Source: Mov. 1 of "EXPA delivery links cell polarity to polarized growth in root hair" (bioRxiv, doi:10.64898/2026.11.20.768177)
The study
The authors examine where the wall-loosening protein EXPA7 goes in trichoblasts (hair-forming root epidermal cells), and test how ROP GTPase activity and vesicle trafficking affect its delivery, using mutants, transgenic lines and brefeldin A.

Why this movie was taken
It is the basic description of EXPA7 localization during root hair development, with no drug treatment mentioned. It is a confocal time-lapse of a living Arabidopsis seedling root (seedlings were generally grown 4 days before imaging) expressing EXPA7pro::EXPA7-mCherry, a fusion protein under its own trichoblast-specific promoter. The exact genetic background is not stated for this movie. Magenta is EXPA7-mCherry; grey is bright-field. Single panel. The green asterisk marks one root hair initiation domain followed by the authors; the cyan asterisk is not explained. The printed clock runs from 0 to 98 min over 50 frames, so about 2 min per frame. A scale bar is drawn but its length is not given for the movie.

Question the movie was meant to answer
Where and when is EXPA7-mCherry seen in trichoblasts, and how do its position and brightness relate in time to changes in cell shape?

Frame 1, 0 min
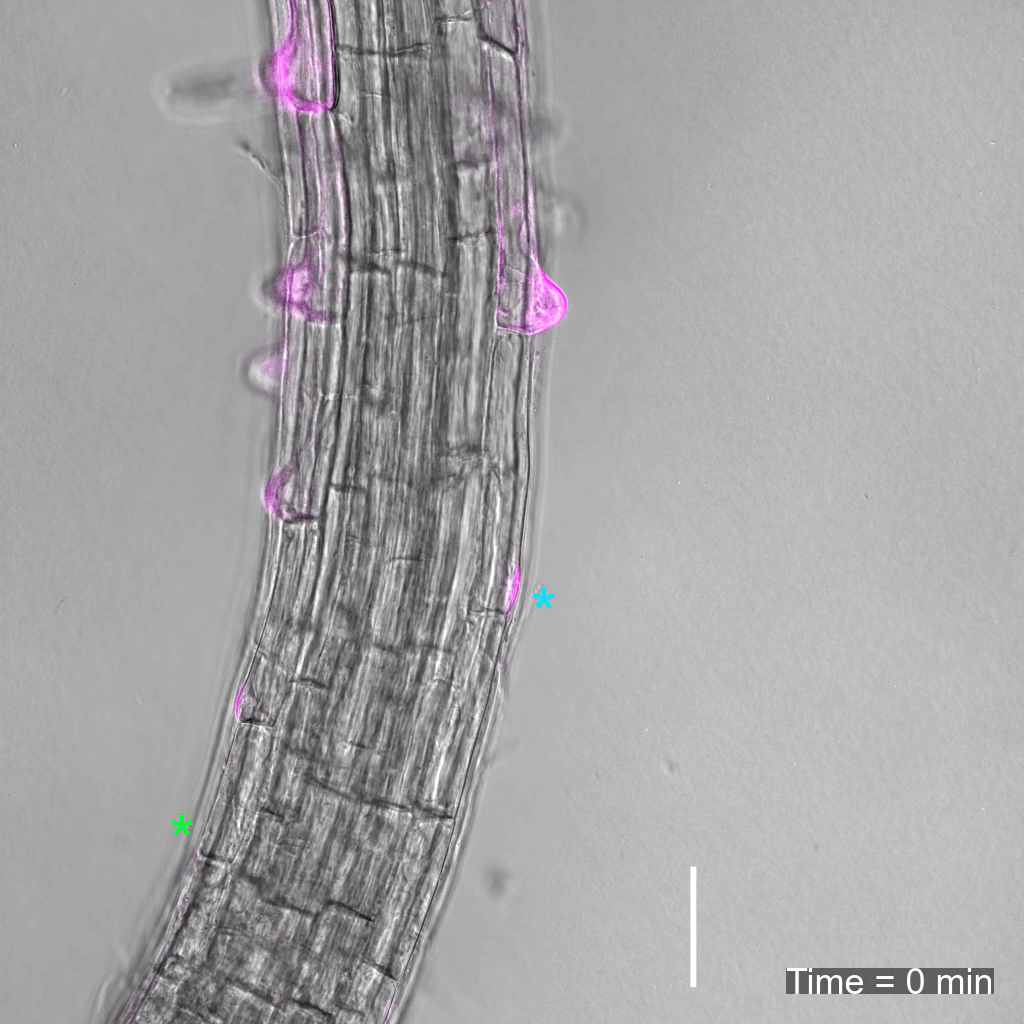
The epidermis of this root is a developmental series, with younger, shorter cells toward the tip (bottom) and progressively older trichoblasts shootward. Each trichoblast normally makes one hair near its rootward end. From other work, ROP GTPases and their activators mark a plasma-membrane patch there before the cell bulges, and the wall then yields locally to turgor before the hair shifts to tip growth. Expansins loosen walls without cutting polymers, probably by disrupting cellulose–matrix contacts. EXPA7 must be made and secreted to reach the wall, so the fusion reports both when its trichoblast-specific promoter is active and where the protein goes. The movie asks whether EXPA7 arrives before, with or after the bulge.

At 0 min, the series already suggests an order. The green-marked trichoblast is still flat, with no clear EXPA7-mCherry at its rootward outer face. The next older cell in its file and the cyan-marked cell carry EXPA7 in a thin crescent on that face, with at most slight swelling. Older cells have distinct bulges rich in EXPA7, and the brightest also show it along their sides and inside the cell, perhaps in secretory compartments. Wall and plasma membrane cannot be separated here, and only following single cells can establish the timing.

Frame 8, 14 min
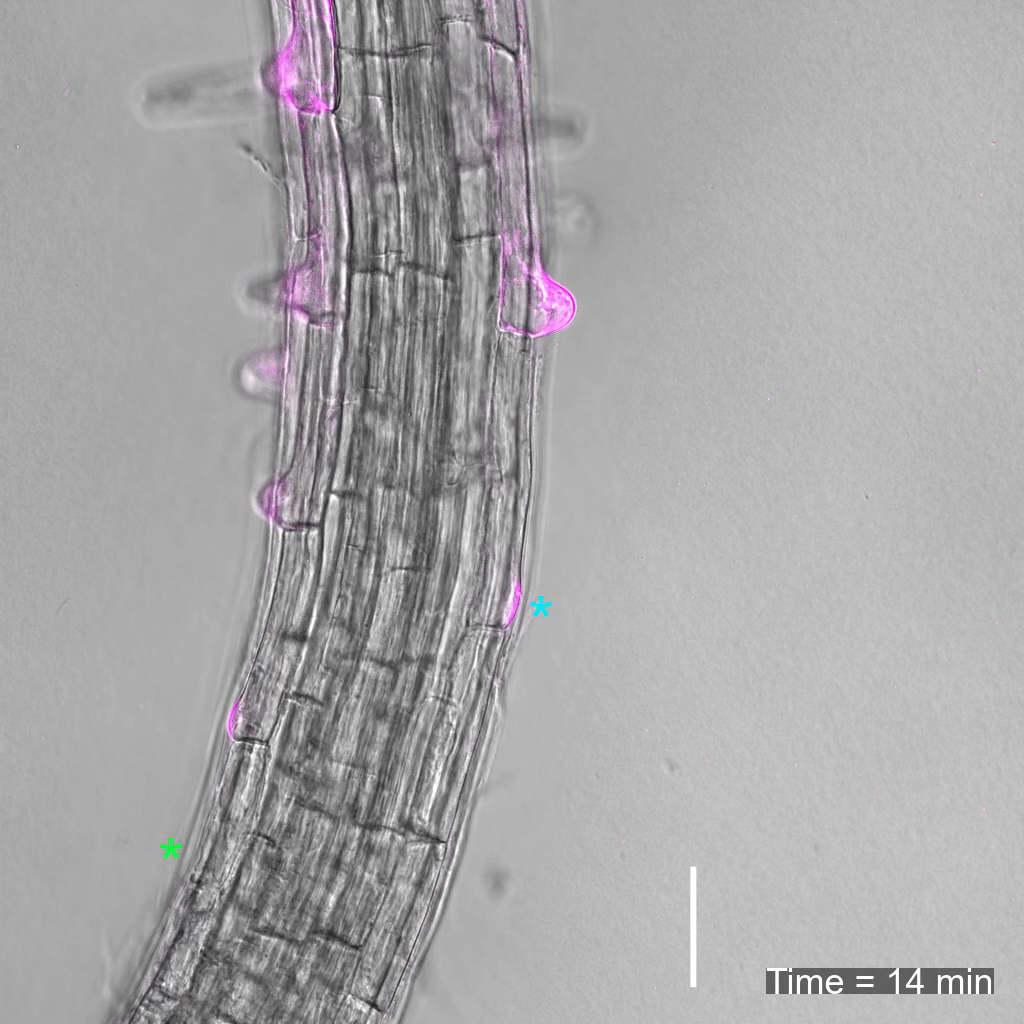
EXPA7 stays at the same patches while the youngest marked trichoblast is still lengthening along the root axis. The green-marked cell has lengthened by about 6% between its end walls, and its outer face remains flat with no clear EXPA7-mCherry. Hair initiation there has not visibly begun, at least by these two measures.

In the next older cell of that file, the EXPA7 crescent has become somewhat stronger and the outer face under it now curves out more. The cyan-marked cell keeps its EXPA7 crescent but swells little. Enrichment can therefore persist for at least 14 min with little shape change, which fits EXPA7 preparing the wall for yielding, though it does not prove cause. Continued targeted secretion probably maintains the patch; slow turnover of protein already in the wall could also do so.

Older EXPA7-rich bulges protrude slightly further, while a more mature hair, out of focus, extends two to three times as far, consistent with established tip growth.

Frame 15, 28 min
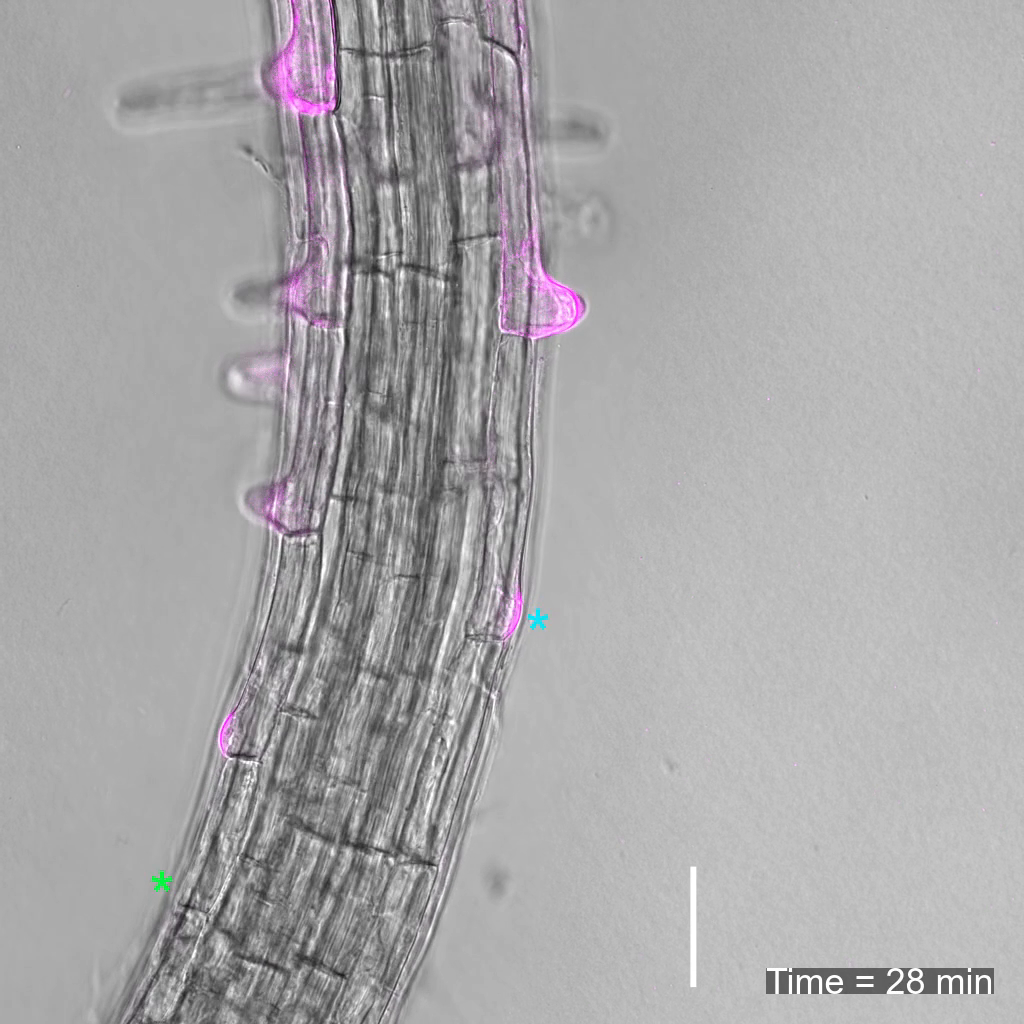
The large older trichoblast is changing its growth mode, as a narrower tip starts to leave its EXPA7-lined dome. Over roughly the last 4 min a small cap has pushed out beyond the dome, which suggests that growth is becoming focused at the apex. EXPA7-mCherry remains strong around the dome and base and looks weaker in the cap. The EXPA7-lined dome wall still runs unbroken across the base of the cap, so the new tip probably leaves the dome above or below the focal plane, and its weaker signal need not mean less EXPA7.

Two young trichoblasts are turning EXPA7-marked patches into swellings. In the cell just shootward of the green-marked one, the outer face has rounded into a low dome lined by EXPA7. The cyan-marked cell, nearly flat until now, has a thicker crescent and is beginning to curve outward, so here a visible EXPA7 patch preceded clear bulging by roughly 20 min or more. This order fits local wall loosening that lets turgor push the wall out, but does not show that EXPA7 is the trigger.

The green-marked cell has lengthened by about another 6%, with its outer face flat and no clear EXPA7, so axial elongation is proceeding without detectable fusion protein. Longer, out-of-focus hairs still advance about two to three times farther than most emerging bulges.

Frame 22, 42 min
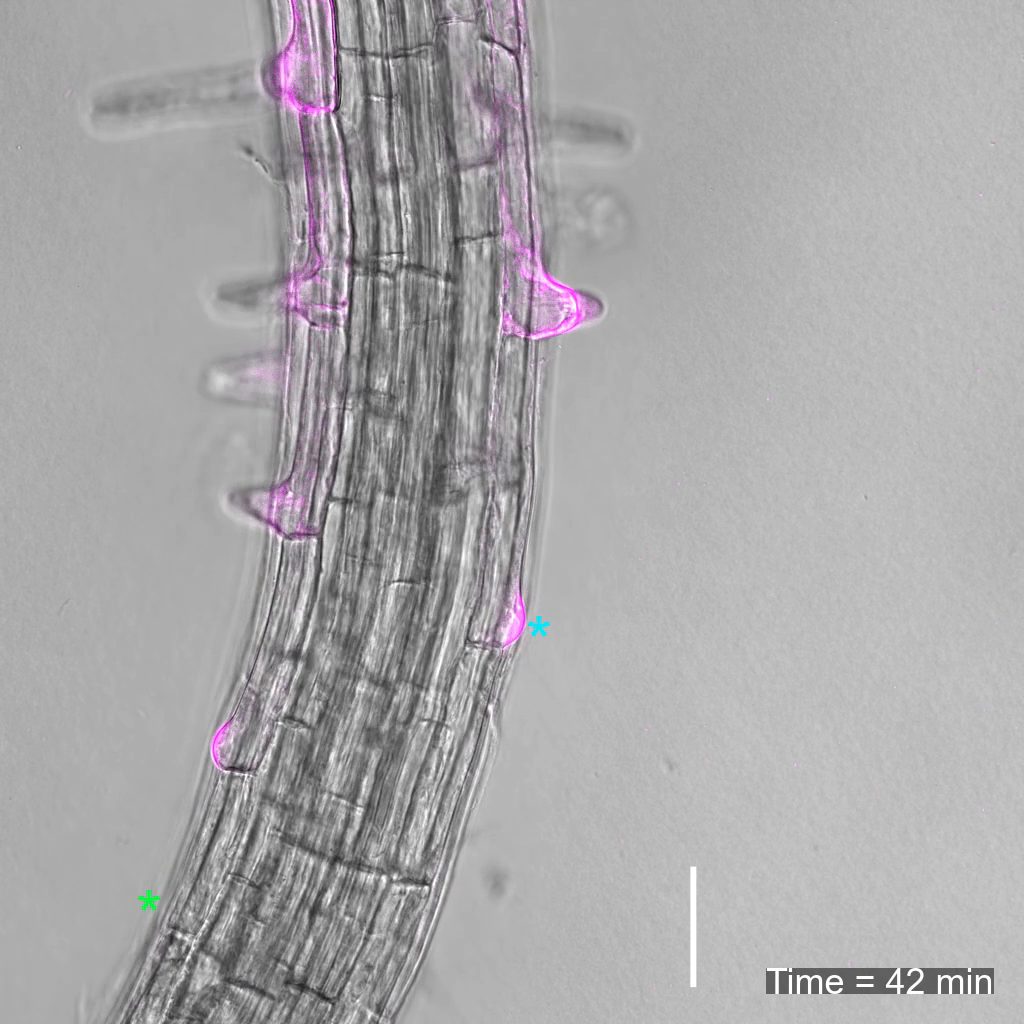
The most advanced trichoblast with its dome in focus is now in tip growth, as the small cap of the previous interval lengthens into a narrow hair. EXPA7-mCherry stays strong around the dome's shoulders and base, and the bright arc at the dome's edge stops moving while the tip advances. Signal is weaker towards the apex. The earlier wall may retain the protein while new apical wall receives less of it or dilutes it by rapid growth. However, the tip's outline has lost its sharpness while the dome stays sharp, so the hair is leaving the focal plane and this alone would dim its apex. From other work, RHD2-generated reactive oxygen and calcium support each other in tip growth (PMC12329188), but neither is seen here.

Several other emerging hairs have tapered and now advance about two-thirds as far per interval as the longer hairs, so their earlier lag is closing.

The two younger EXPA7-marked cells remain in the bulging phase: the dome next to the green-marked cell rounds out further, and the cyan-marked swelling becomes clearer, with EXPA7 still covering its outer face. The green-marked cell keeps elongating, flat and without clear EXPA7.

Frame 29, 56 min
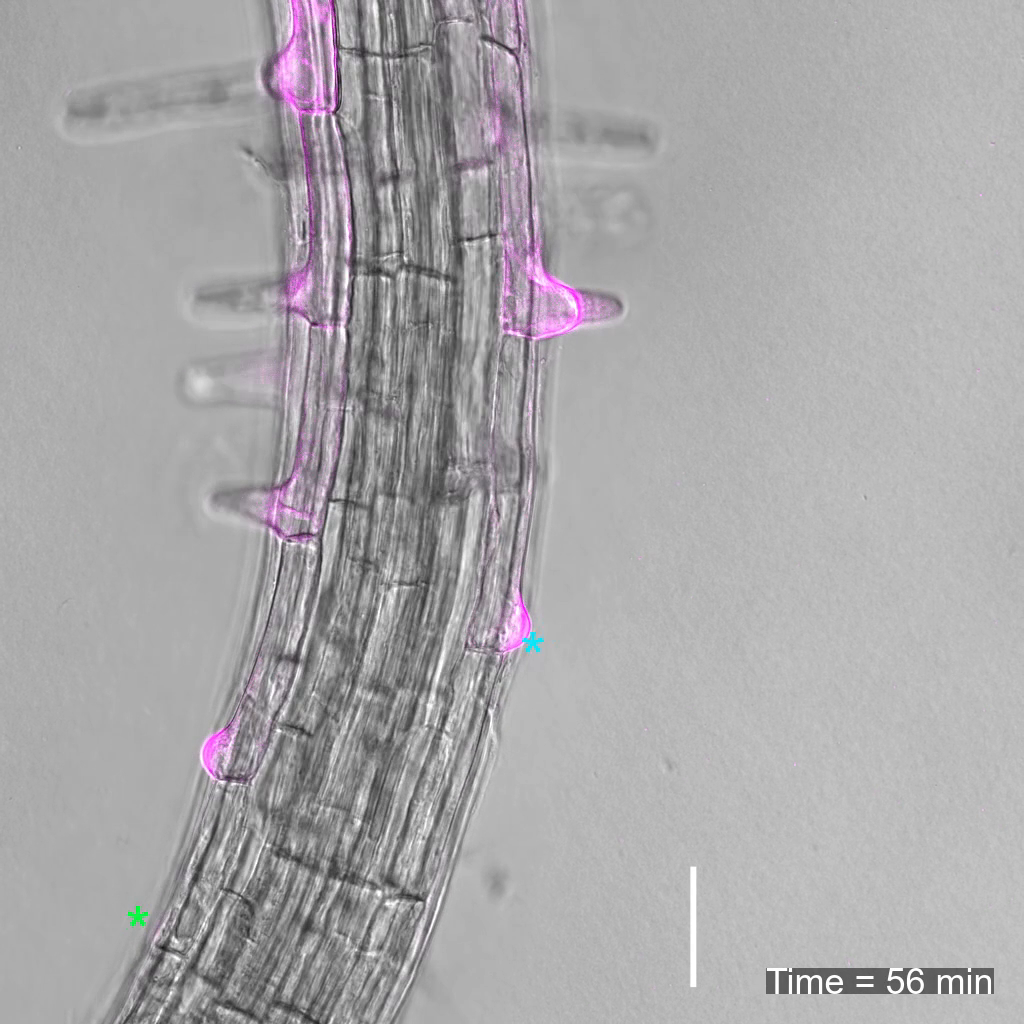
EXPA7 is now reaching the green-marked trichoblast before its wall bulges. A faint patch of EXPA7-mCherry has appeared over roughly the last 4–6 min on the outer face near its rootward end, while that face is still flat. The whole cell does not light up first, so delivery appears targeted from the outset, probably by secretion toward a domain already specified by ROP signalling, which is not imaged here. The signal is still near the detection limit, so undetected protein could have arrived earlier.

In the next older cell, the dome protrudes further and EXPA7 fills more of it instead of mainly lining its rim, with fainter signal along the cell's sides. This could be secretory cargo or the curved wall seen obliquely. The cyan-marked swelling also grows.

The leading hair lengthens from its dome, with EXPA7 strong around the shoulders and base, faint in the new shaft and almost undetectable at the tip. The strong arc still runs right across the mouth of the hair. A hair cut through its middle should be open there, so the plane probably catches the dome wall beside it. The weak shaft and tip are therefore poor evidence that EXPA7 is absent from growing wall.

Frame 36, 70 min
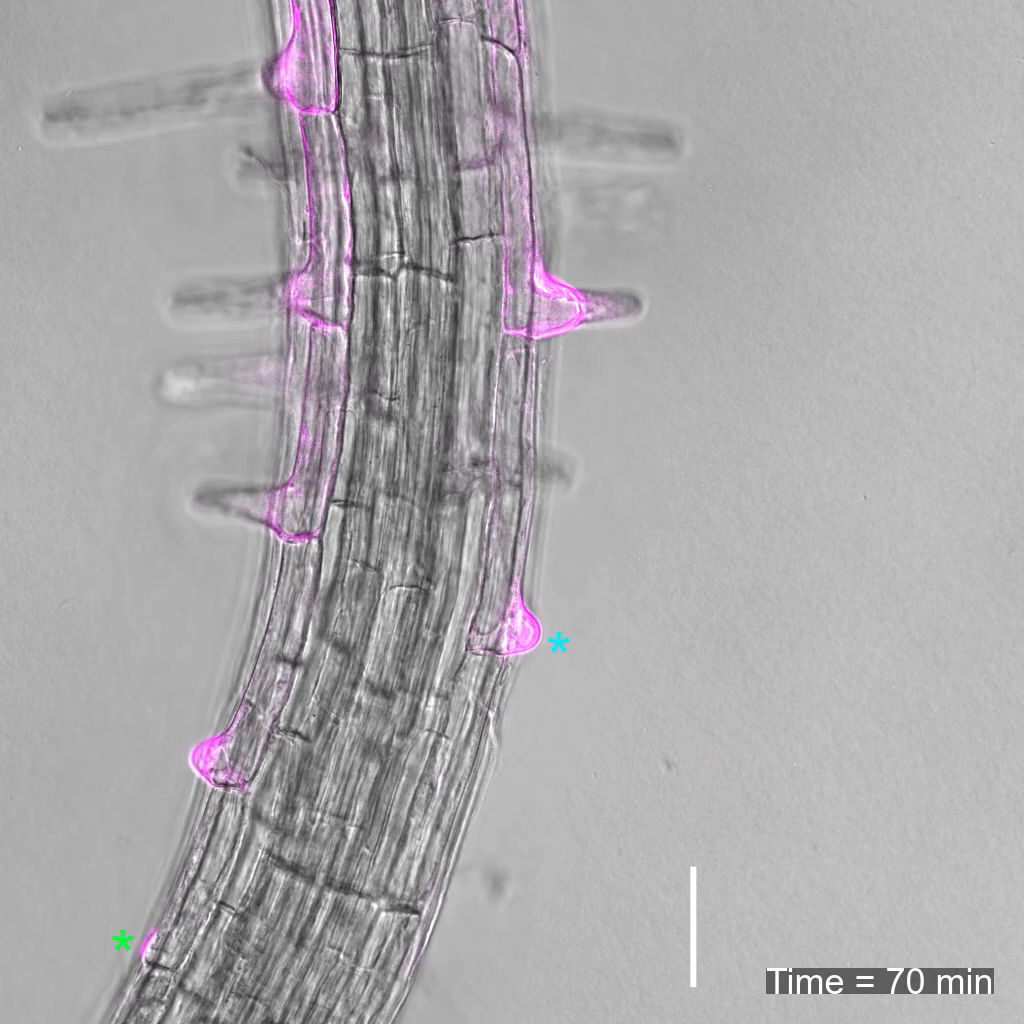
EXPA7 is building up in the green-marked trichoblast before any clear bulge forms. The faint patch has become a distinct crescent at the rootward end of the outer face, with several times more signal than at 56 min, while that face remains almost flat. The cell lengthens by another 7–8%, so axial elongation has not slowed. Enrichment thus persists and strengthens for about 14 min, repeating the order seen in the cyan-marked cell. Sustained local secretion, probably into a ROP-marked domain, is the likely source. A slight initial curve could be below detection.

The two older domes continue outward, covered by EXPA7 but advancing only about half as far as the tip of the leading hair, which itself moves about three-quarters as far as the longest hairs. The strong EXPA7 arc at that hair's dome stays put while the tip moves on, which favours retention in older wall. Faint signal in the shaft means delivery beyond the dome is not zero. How much reaches the apex cannot be judged, because the tip is now clearly out of focus.

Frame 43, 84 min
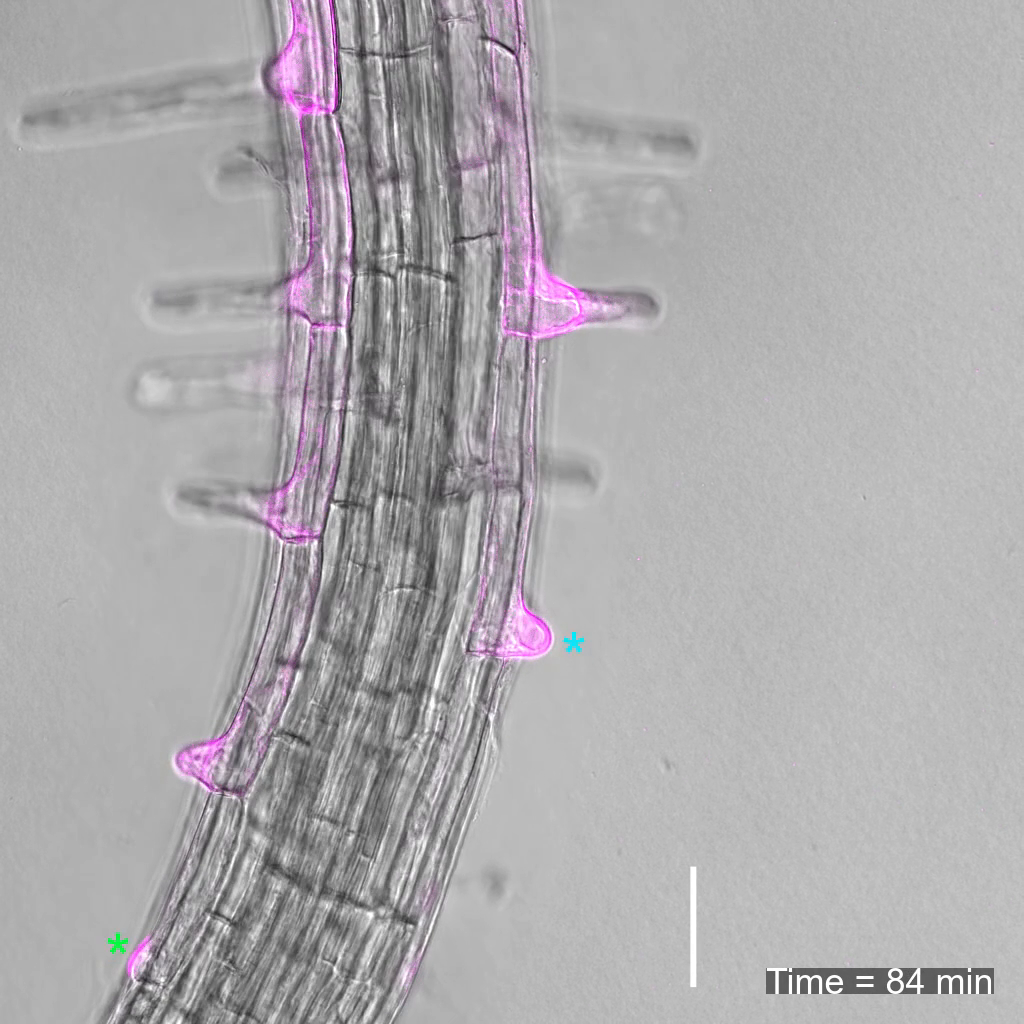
The green-marked trichoblast is now bulging. Its EXPA7-covered outer face started to move outward at about 70–76 min, roughly 20 min after EXPA7 became detectable there, and it now curves gently beneath a thicker crescent. One cell has thus gone from no clear signal, to a patch on a flat wall, to early swelling. This supports EXPA7 delivery preceding visible wall yielding, although ROP signalling or wall acidification, neither imaged, could set the timing of both.

Two further trichoblasts, on the opposite flank at a similar distance from the root tip, have gained local EXPA7 patches that were barely detectable at 70 min. Local rather than whole-cell onset is therefore not peculiar to the green-marked cell, though these are too blurred to judge wall shape.

The next older dome has narrowed toward its tip and now advances almost as fast as the leading hair, suggesting that it is entering tip growth. EXPA7 still covers its apex but is somewhat dimmer there than at 70 min, as the tip's outline also begins to blur. The cyan-marked bulge extends about two-thirds as fast and remains rounder.

In older hair cells, internal EXPA7 patches shift within minutes while the peripheral outline persists. Some fusion protein is therefore probably in moving cytoplasm or secretory compartments, alongside a more stable wall or membrane pool.

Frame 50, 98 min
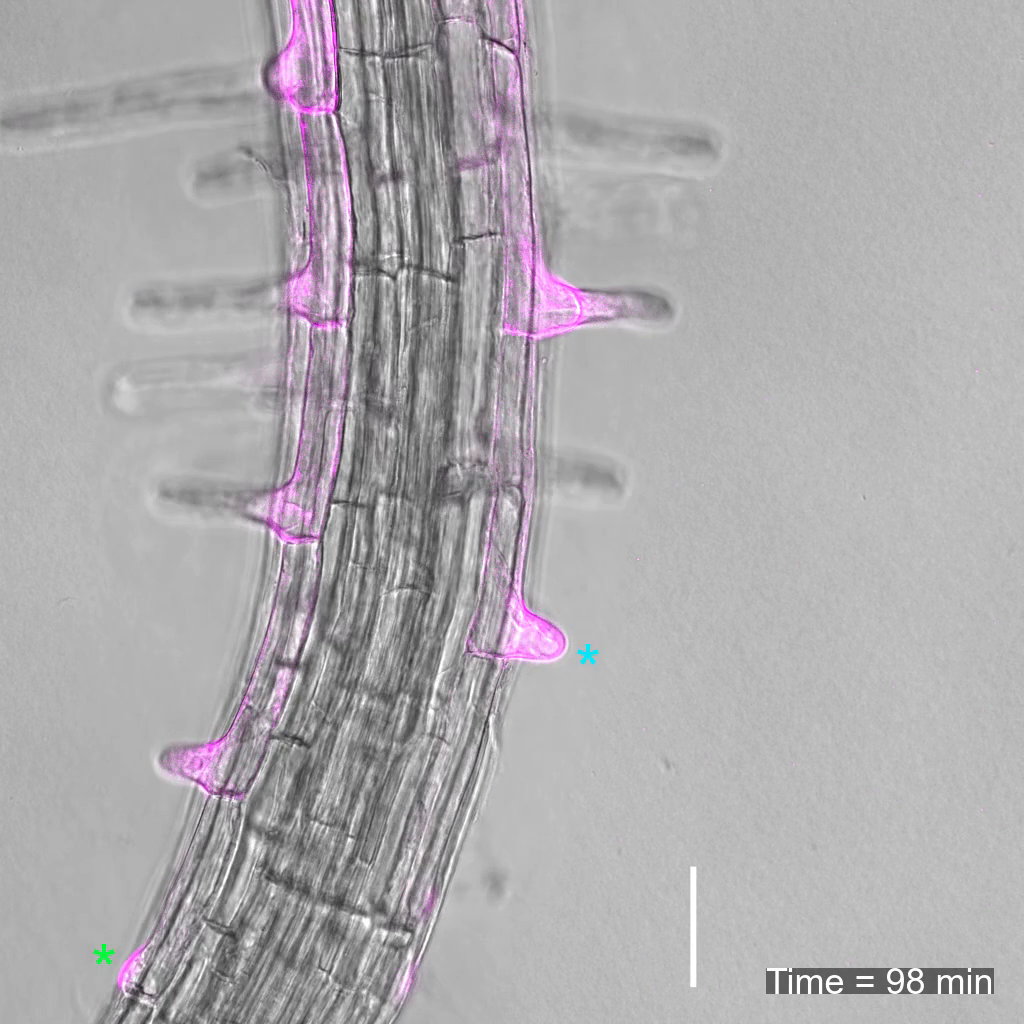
The trichoblast just shootward of the green-marked cell is now in tip growth. Its dome has drawn out into a short, tapered hair that advances slightly faster than the leading hair, and the cell itself has almost stopped lengthening along the root. EXPA7-mCherry, which was already dimming at the apex at 84 min, is now much weaker there and remains strong at the shoulders and base. Reduced delivery or dilution by fast-added new wall could explain this. But the tip has blurred as its signal fell, so a hair tilting out of the focal plane explains it equally well. In other work ROP proteins stay at the tip of growing hairs and the EXPA7 promoter remains active (PMC6432664), so lasting delivery to the apex is not excluded.

The cyan-marked hair, growing more slowly and still blunt, keeps a sharp outline and EXPA7 around its whole apex. Growth stage or focus could account for the difference.

The green-marked cell's swelling is now clear, with EXPA7 concentrated at its rootward outer face. Within this one cell, targeted EXPA7 came before bulging. The two patches on the opposite flank have brightened further. This fits a role in initial wall loosening, but cause would need perturbation, for example of EXPA7 or ROP activity.

